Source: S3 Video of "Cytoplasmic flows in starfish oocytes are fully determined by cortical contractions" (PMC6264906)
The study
The authors film live, maturing oocytes of the bat star Patiria miniata around the first meiotic division, when a surface contraction wave is known to occur, and combine image analysis with physical modelling to relate cell shape changes to movement of the cytoplasm.

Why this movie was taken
It is part of the basic description of cell shape. One untreated oocyte, jelly coat kept, is filmed by transmitted light (no fluorescent marker) in a slice containing the animal-vegetal axis. Left: the oocyte with its computed outline (blue), the animal-vegetal axis (blue line) and the centre of mass (cyan cross). Right: distance of the outline from the centre of mass (µm) against angle (radians); 0 is the animal pole, ±π the vegetal pole. Orange crosses: tracked data; green: Fourier-smoothed curve; blue: its version made symmetric about the axis. Imaged at one frame per second; the printed clock runs from 0 to 16 min. Scale bar 25 µm.

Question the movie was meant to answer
Does the outline of the oocyte change over time, where and when, and how symmetric is it about the animal-vegetal axis?

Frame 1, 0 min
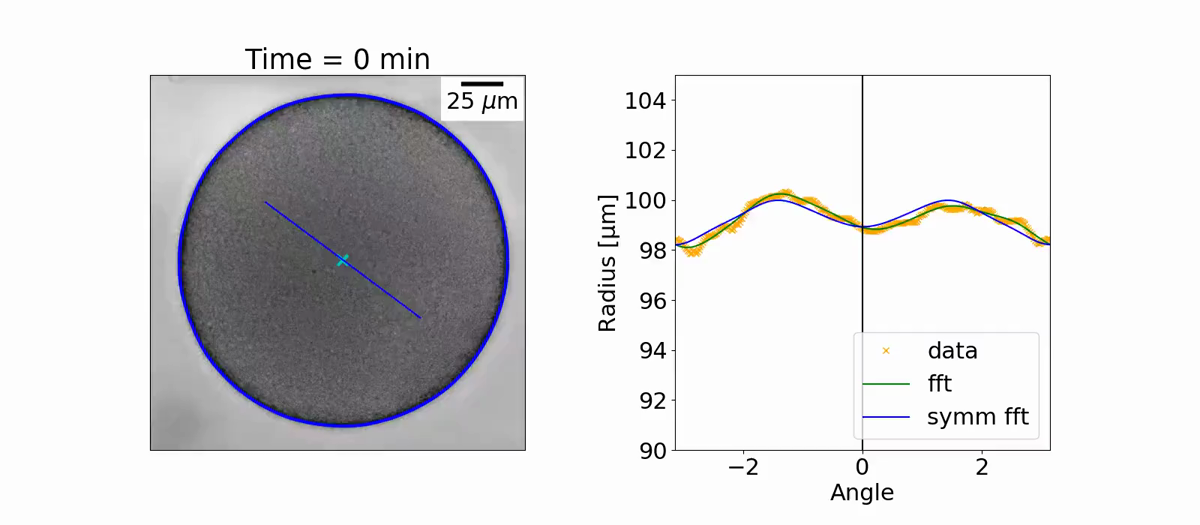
The oocyte is at rest before any visible contraction, held close to a sphere, probably by an evenly tensed actomyosin cortex under its membrane. Its outline lies about 98 to 100 µm from the centre of mass, slightly shorter along the animal-vegetal axis (about 99 µm at the animal pole, 98 µm at the vegetal pole) than at the equator (about 100 µm). The two flanks match to within about half a micrometre at the equator but differ by roughly 1 µm beside the vegetal pole, so the cell is only nearly symmetric about its axis. The cytoplasm, packed with yolk granules that scatter the light, looks uniform, and no large clear germinal vesicle is seen, which fits a maturing oocyte whose nuclear envelope has already broken down.

In starfish, 1-methyladenine triggers maturation by activating Cdk1-cyclin B, and the meiotic spindle then anchors beneath the animal pole. From other work, Cdk1-cyclin B released from the animal-side nucleus forms a gradient, highest at the animal pole; as cyclin B is degraded at the end of metaphase I, activity falls below a critical threshold first at the vegetal pole. Rho, probably through Ect2, is then freed from inhibition in a band that travels from vegetal to animal pole, recruiting myosin II and tightening the cortex [PMC5636809]. Because the cytoplasm is nearly incompressible, such squeezing should displace it. The movie will test how far, where and when this cortex reshapes the cell; the slight flattening now is the baseline, its cause unclear.

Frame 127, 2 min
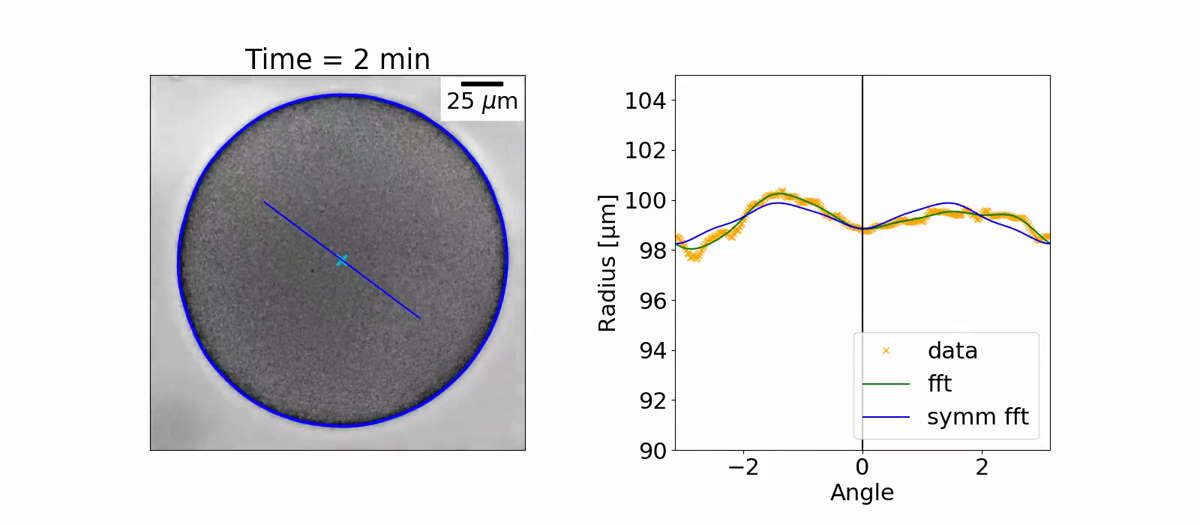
The oocyte stays in its pre-wave state, with cortical tension and internal pressure apparently in balance: over these two minutes no part of the outline contracts or bulges progressively. The animal pole remains about 99 µm from the centre of mass and the vegetal pole about 98 µm, and the changes of a few tenths of a micrometre come and go, so they set the noise floor for judging the wave. A dark granule near the cell centre also keeps its place, so no bulk cytoplasmic flow is evident, as expected if nothing is squeezing the cell.

The roughly 1 µm mismatch between the flanks beside the vegetal pole persists. This unevenness probably reflects passive shape, or contact with the jelly coat, rather than one-sided contraction. If Cdk1 activity has begun to fall, it has not yet produced a mechanical response visible here; Rho and myosin activity themselves cannot be read from transmitted light.

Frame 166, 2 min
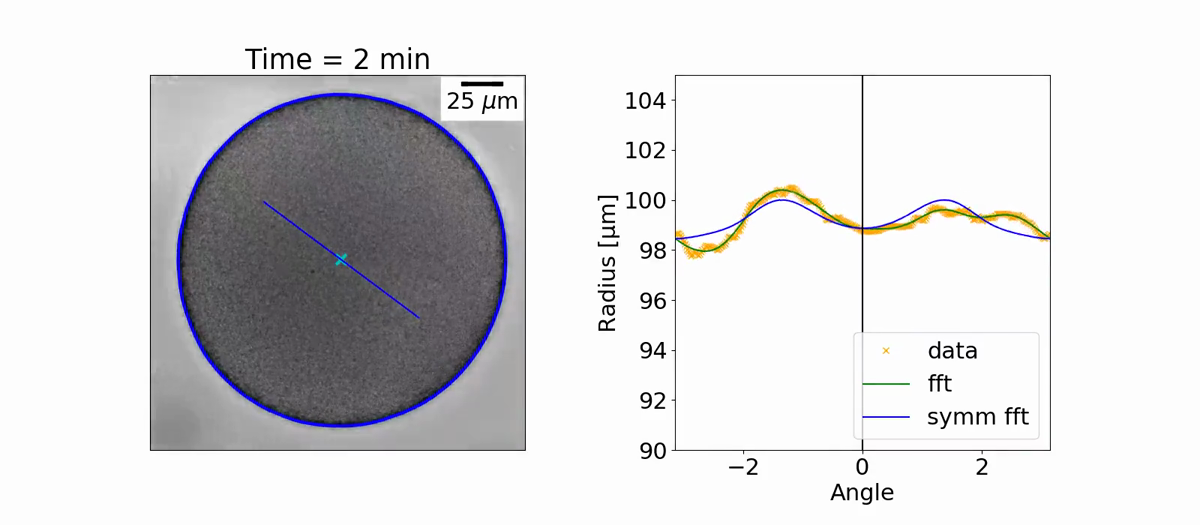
The oocyte is still mechanically quiet: over these few tens of seconds no part of its cortex shortens or bulges in a sustained way. The animal pole holds at about 98.9 µm from the centre of mass and the vegetal pole at about 98.3 to 98.5 µm. One flank rises from about 100.3 to 100.6 µm at the equator while the dip beside the vegetal pole deepens by a similar amount, but both then largely recover, so this is fluctuation or tracking noise rather than the start of a wave.

The mismatch between flanks near the vegetal pole persists and briefly approaches 2 µm, larger than the roughly 1 µm noted earlier. Because it stays in place instead of travelling toward the animal pole, it still looks like passive shape or outside contact rather than a Rho-driven band. The dark granule near the centre also stays put, giving no sign of bulk flow.

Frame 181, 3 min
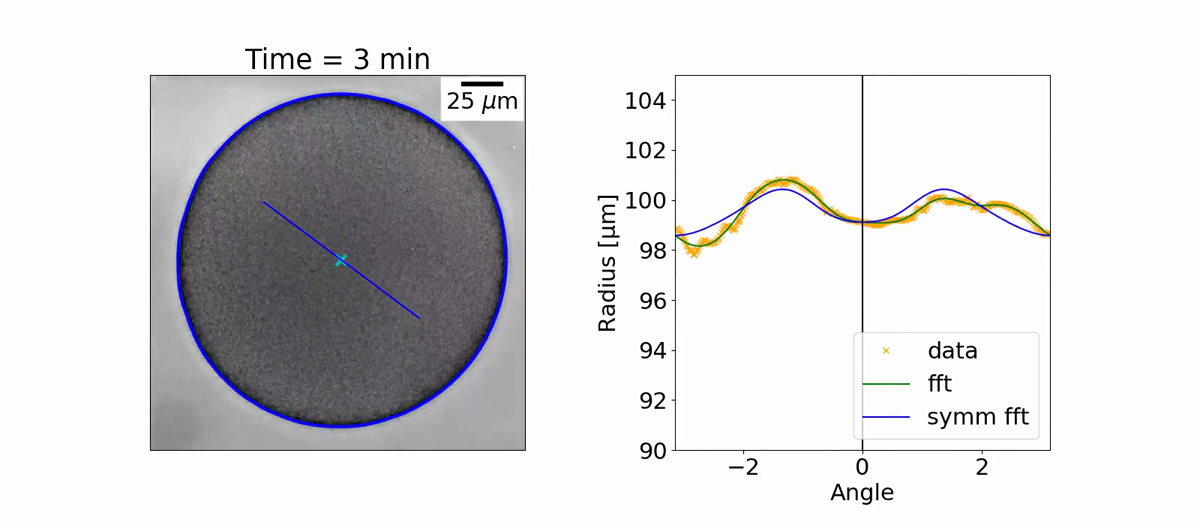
The oocyte has still not begun its contraction wave. Its only change is an abrupt one: within about two seconds the whole outline reads roughly 0.2 to 0.4 µm farther out (equatorial flanks from about 100.4 to 100.8 µm and from 99.6 to 100.0 µm, animal pole from 98.9 to 99.1 µm), then it holds steady. A Rho-myosin band would shorten one region while the nearly incompressible cytoplasm pushed another outward, and it would move along the axis. Here no region shortens. Real swelling would mean close to 1% more volume in seconds, too fast for water entry across the membrane, so this is probably a small focus or edge-detection shift.

The flank mismatch beside the vegetal pole stays in place at about 1.5 µm, and the dark granule near the centre does not drift. The cortex therefore shows no sign of squeezing the cytoplasm yet, and steps of this size must be discounted when timing the wave's onset.

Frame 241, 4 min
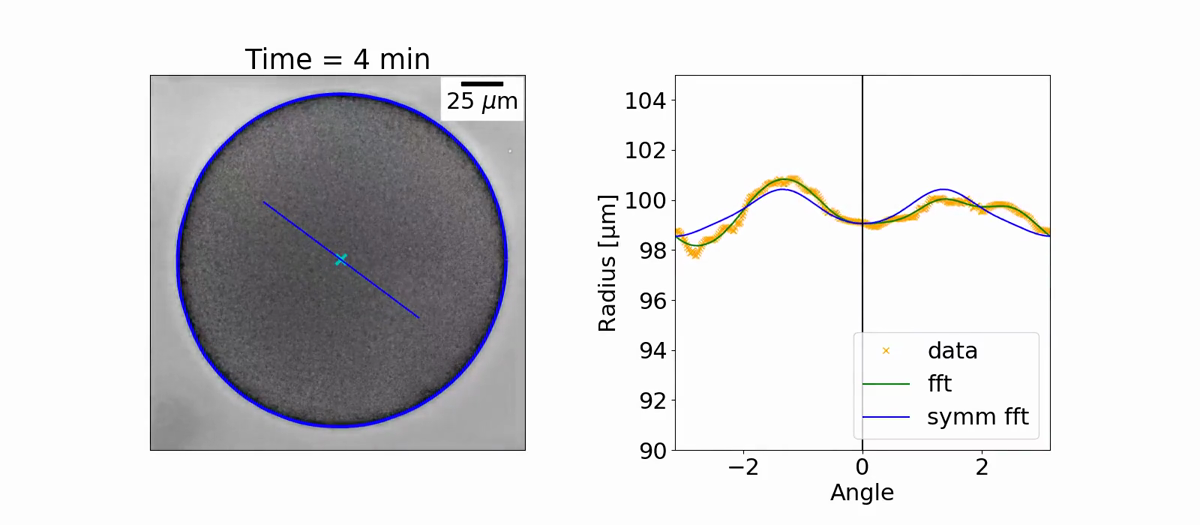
The oocyte remains mechanically quiet for nearly another minute, with no sign of the contraction wave. Its animal pole stays near 99.1 µm from the centre of mass, its vegetal pole near 98.6 µm and its two equatorial flanks near 100.8 and 100.0 µm. All vary by only about 0.1 µm, so cortical tension and internal pressure still appear balanced.

The outline has kept the small outward step noted earlier without drifting further, which argues against continuing swelling and fits a focus or detection shift. The roughly 1.5 µm flank mismatch beside the vegetal pole also stays fixed, as expected of passive shape rather than a travelling Rho-myosin band. The dark granule near the centre fades in and out of view but reappears in the same place, so there is no sign of bulk flow, although one granule samples little of the cytoplasm. Any biochemical preparation for the wave, such as falling Cdk1 activity, would be invisible here.

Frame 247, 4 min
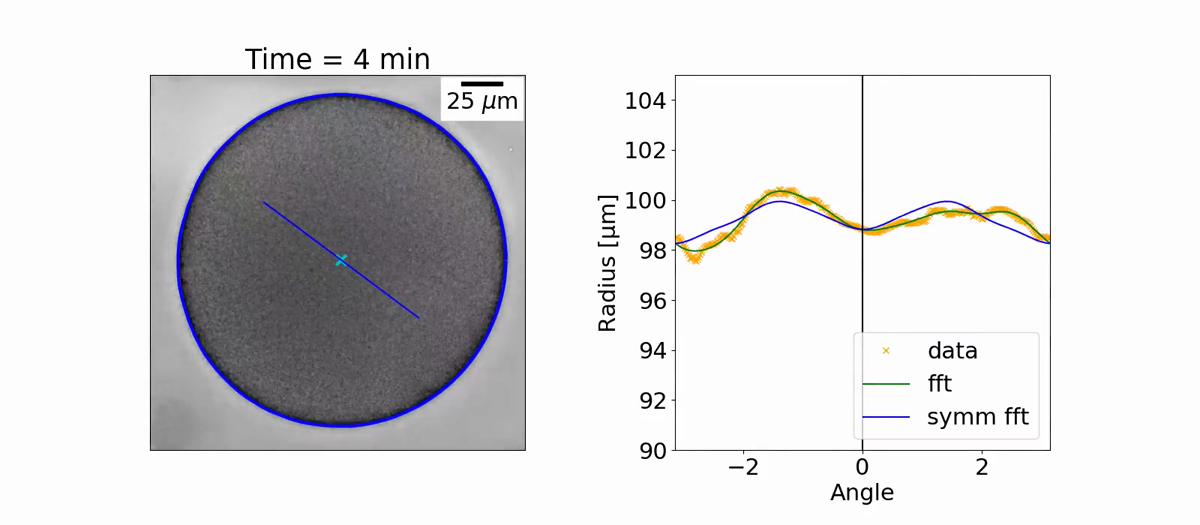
The oocyte is still waiting for its contraction wave. Within about one second, the whole outline reads 0.3 to 0.5 µm closer to the centre of mass: the animal pole goes from about 99.1 to 98.8 µm, the vegetal pole from 98.6 to 98.3 µm, and the equatorial flanks from 100.8 to 100.4 µm and from 100.0 to 99.5 µm. This nearly cancels the outward step at 3 min, so the reading probably switches between two edge-detection states.

A real shrinkage all round would cost the oocyte about 1% of its volume in a second, too fast for water to leave. Cortical tightening alone cannot compress the cytoplasm, and a compensating bulge outside this slice is unlikely to appear so abruptly. The flank mismatch near the vegetal pole keeps its place, and the granular cytoplasm shows no clear displacement, so there is no evidence yet of a travelling Rho-myosin band.

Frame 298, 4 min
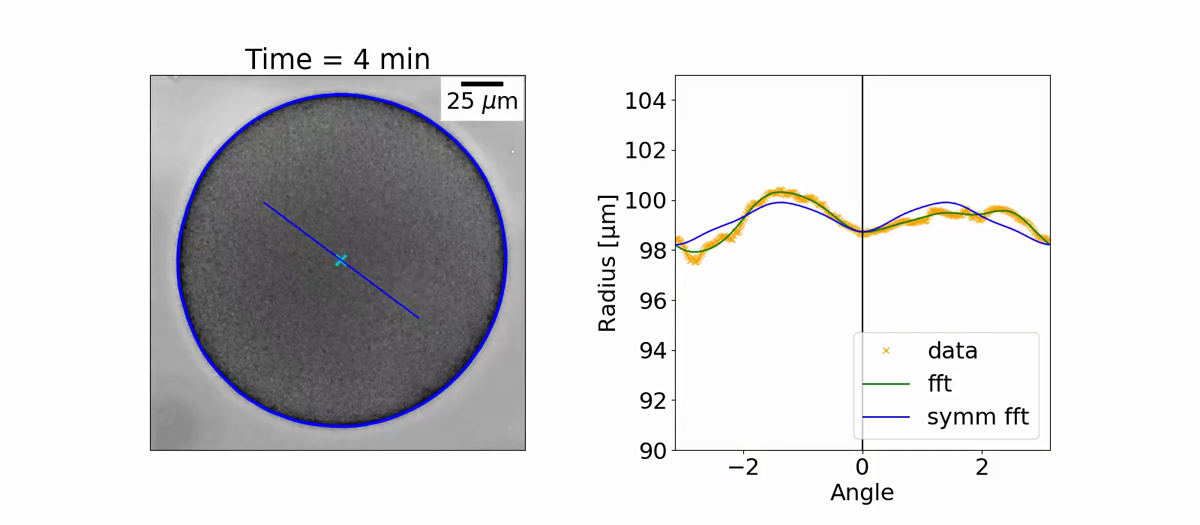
The oocyte stays mechanically quiet for most of another minute, with no sign that a contraction wave has started. Its animal pole remains about 98.7 to 98.8 µm from the centre of mass, its vegetal pole about 98.2 to 98.3 µm, and its equatorial flanks about 100.3 and 99.5 µm. Any overall inward drift is about 0.1 µm, within the noise. The oocyte therefore did not go on shrinking after the sudden inward step, which supports a measurement shift rather than water loss or the start of cortical tightening.

The cortex beside the vegetal pole, where the wave is expected to begin from other work, neither flattens nor bulges further, and the roughly 1.5 µm flank mismatch there stays put. The granular cytoplasm shows no coherent displacement. Rho is probably not yet driving enough myosin contraction to deform the cell measurably, though weak cortical activity could go unseen.

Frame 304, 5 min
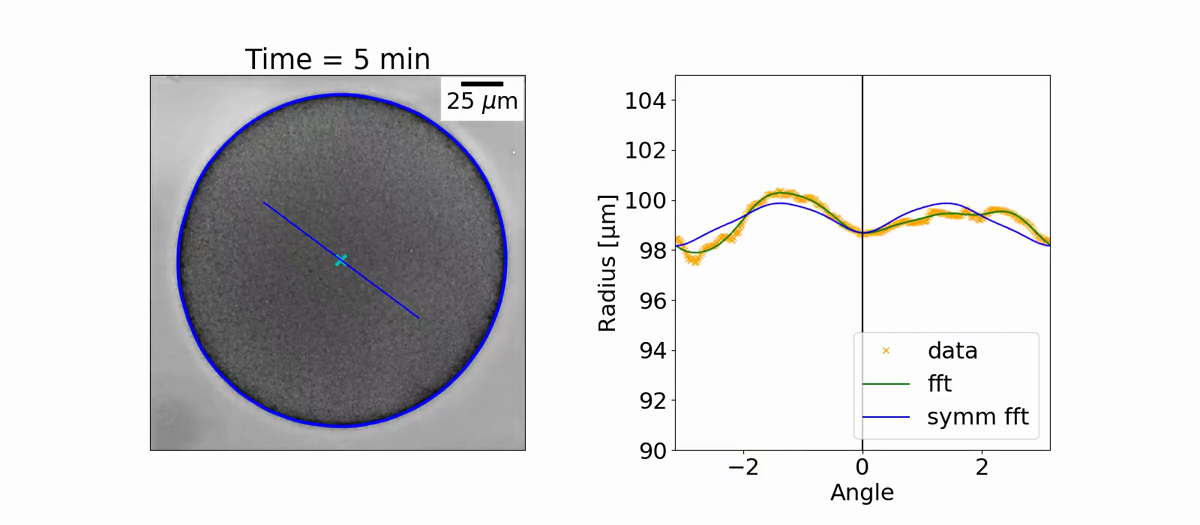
The oocyte remains in its pre-wave state, with no lasting shape change. Its animal pole stays near 98.7 µm from the centre of mass, its vegetal pole near 98.2 µm, and its equatorial flanks near 100.3 and 99.5 µm. The cortex beside the vegetal pole also keeps its uneven outline.

For a moment both flanks read about 0.5 µm farther out while the poles stayed put, then they returned. Taken alone, this could suggest the cell being squeezed along its axis, but the poles did not move inward to supply the displaced volume, and the granular cytoplasm shows no matching shift. It is therefore probably a tracking error. This qualifies the earlier idea of two whole-outline detection states, since the error can also be confined to the flanks. A true Rho-myosin band should deform the cortex persistently and travel toward the animal pole; neither is seen yet.

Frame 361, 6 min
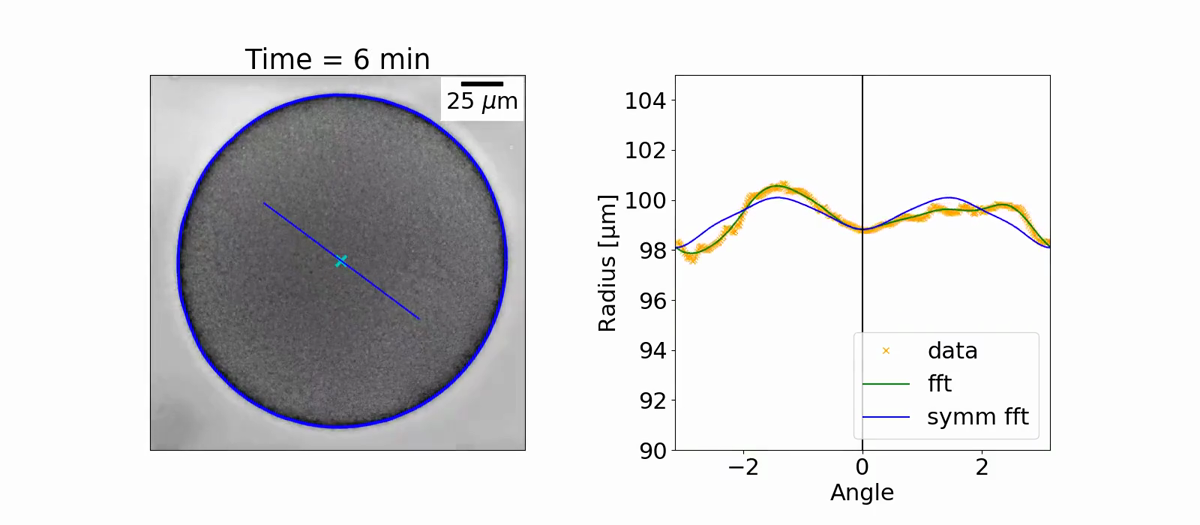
The oocyte probably remains in its pre-wave state, although its outline is now slightly less steady. Both equatorial flanks end 0.1 to 0.3 µm farther out (about 100.6 and 99.6 µm), and one shoulder between equator and vegetal pole also rises by about 0.3 µm. The vegetal pole first reads up to 98.6 µm, then slips back to about 98.1 µm, while the animal pole wavers between 98.6 and 98.9 µm.

A vegetal pole moving inward as the flanks move outward is what early vegetal cortical tightening could produce, with displaced cytoplasm pushing out elsewhere. However, these changes are no larger than the earlier measurement jumps, and the vegetal pole is only about 0.1 µm below its starting value, so I would not call this onset. The dark granule near the centre keeps its place, showing no bulk flow there. If a Rho-myosin band has started, the vegetal shortening should persist and grow.

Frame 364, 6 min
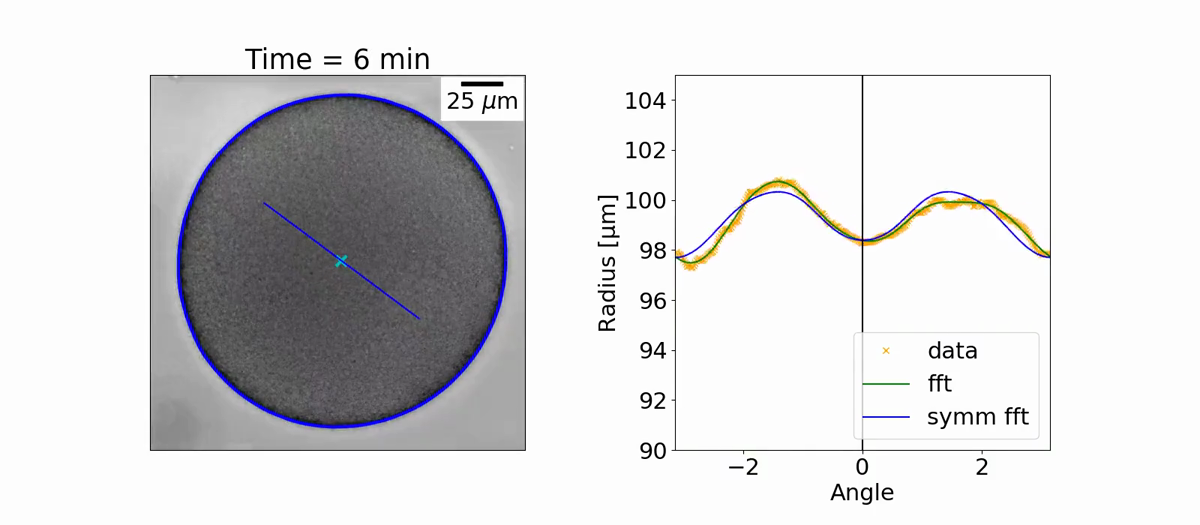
The oocyte may be at the very start of flattening, but most of this interval's change is probably not real. The animal pole reading goes from about 98.8 to 98.4 µm from the centre of mass and the vegetal pole from 98.1 to 97.7 µm, while the equatorial flanks move out, from about 100.6 to 100.75 µm and from 99.6 to 99.95 µm. If the cell is round about its axis, this shortening and widening would nearly conserve volume, as expected when cytoplasm is displaced from the poles toward the equator.

However, the readings change almost at once, too fast for a viscous cell, and the cell edge in a companion movie of this same oocyte shows no such step at 6 min, only a vegetal pole that has begun to sink by a tenth or two of a micrometre. The jump is therefore probably another tracking shift; a slow vegetal sinking beneath it would fit early cortical tightening. The dark granule near the centre stays put, so no cytoplasm is being pushed along the axis yet. The reading of the bulging shoulder beside the vegetal pole also falls by about 0.3 µm, which the same shift could explain.

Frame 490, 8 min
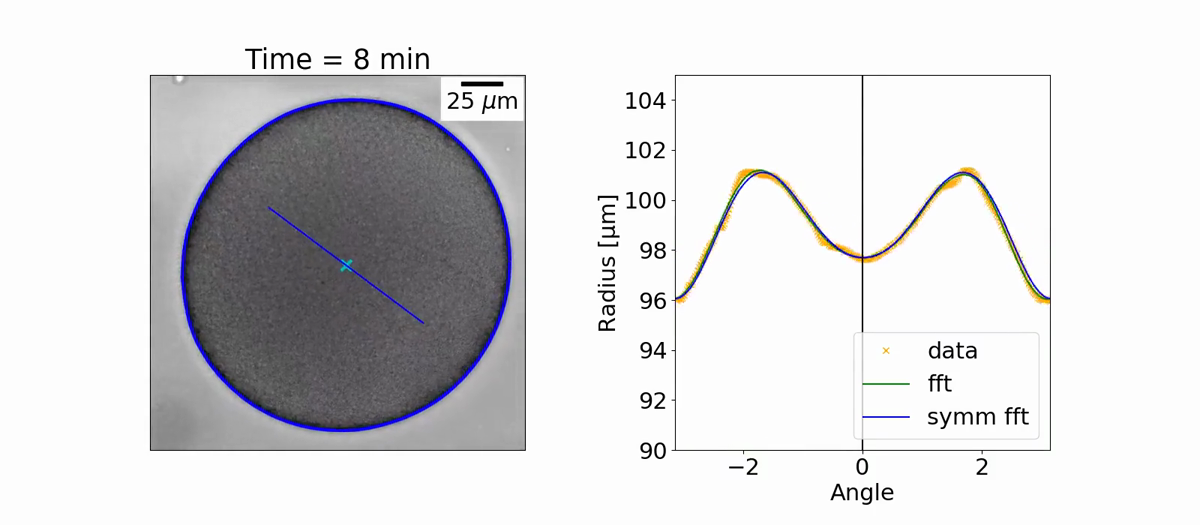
The oocyte now begins its contraction wave: the vegetal pole flattens, at first barely and then quickly in roughly the last 40 seconds. Its distance from the centre of mass falls from 97.7 to about 97.4 µm, then to 96.0 µm, while the animal pole sinks less, from 98.4 to 97.7 µm. Both flanks rise to about 101.1 µm, enough to roughly conserve volume if the cell is round about its axis, so the cytoplasm is being redistributed toward a belt just vegetal of the equator.

The squeeze also drives an internal stream. The dark granule, still until about 7 min, moves roughly 5 µm toward the animal pole relative to the centre of mass, and cytoplasm along the axis moves that way at about 0.2 µm/s, faster than cytoplasm nearer the flanks. The whole cell shifts the same way, but too slowly to account for this.

Probably Rho-driven myosin is raising vegetal cortical tension, as known from other work; against shared internal pressure, a tenser cortex curves less. The animal pole could sink passively. Travel of the flattening toward the animal pole is not yet evident.

The flanks now match to a few tenths of a micrometre: axially symmetric tension has, for now, probably overridden the vegetal mismatch.

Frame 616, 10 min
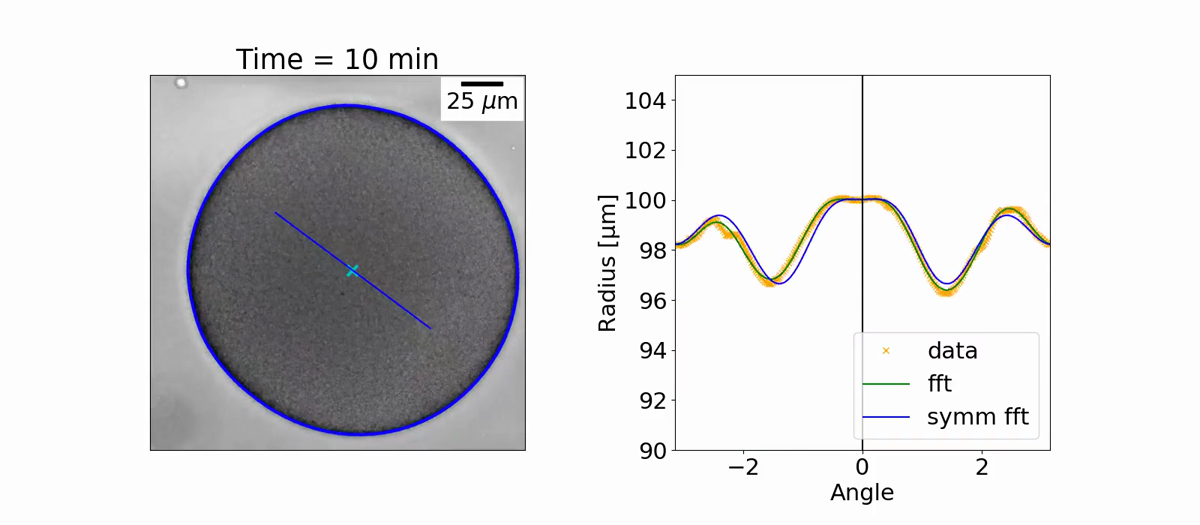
The oocyte's contraction wave now travels toward the animal pole. The vegetal pole reaches its flattest (about 95.8 µm from the centre of mass), then recovers to about 98.2 µm as an inward dip forms between it and the equator. The dip moves to just animal of the equator and deepens to about 96.5 µm. The bulge ahead slides from the equator to the animal pole at roughly 1.2 µm/s; that pole first sinks to 96.9 µm, then rises to 100.0 µm, so its early sinking was probably passive.

A moving Rho-myosin band best explains this: the tense belt flattens, the cortex behind relaxes and rounds out again, and displaced cytoplasm fills the softer animal end, so the flattened cell becomes elongated along its axis. The internal stream reports the same handover. While the vegetal half is squeezed, the dark granule goes on toward the animal pole, by about another 10 µm relative to the centre of mass; once the belt reaches the equator, just before 10 min, the axial flow stops and turns back toward the vegetal pole.

Both flanks follow this sequence, but one dip lags by about 0.15 radian and the vegetal shoulders differ by about 0.5 µm, so the vegetal unevenness is returning as the tension leaves.

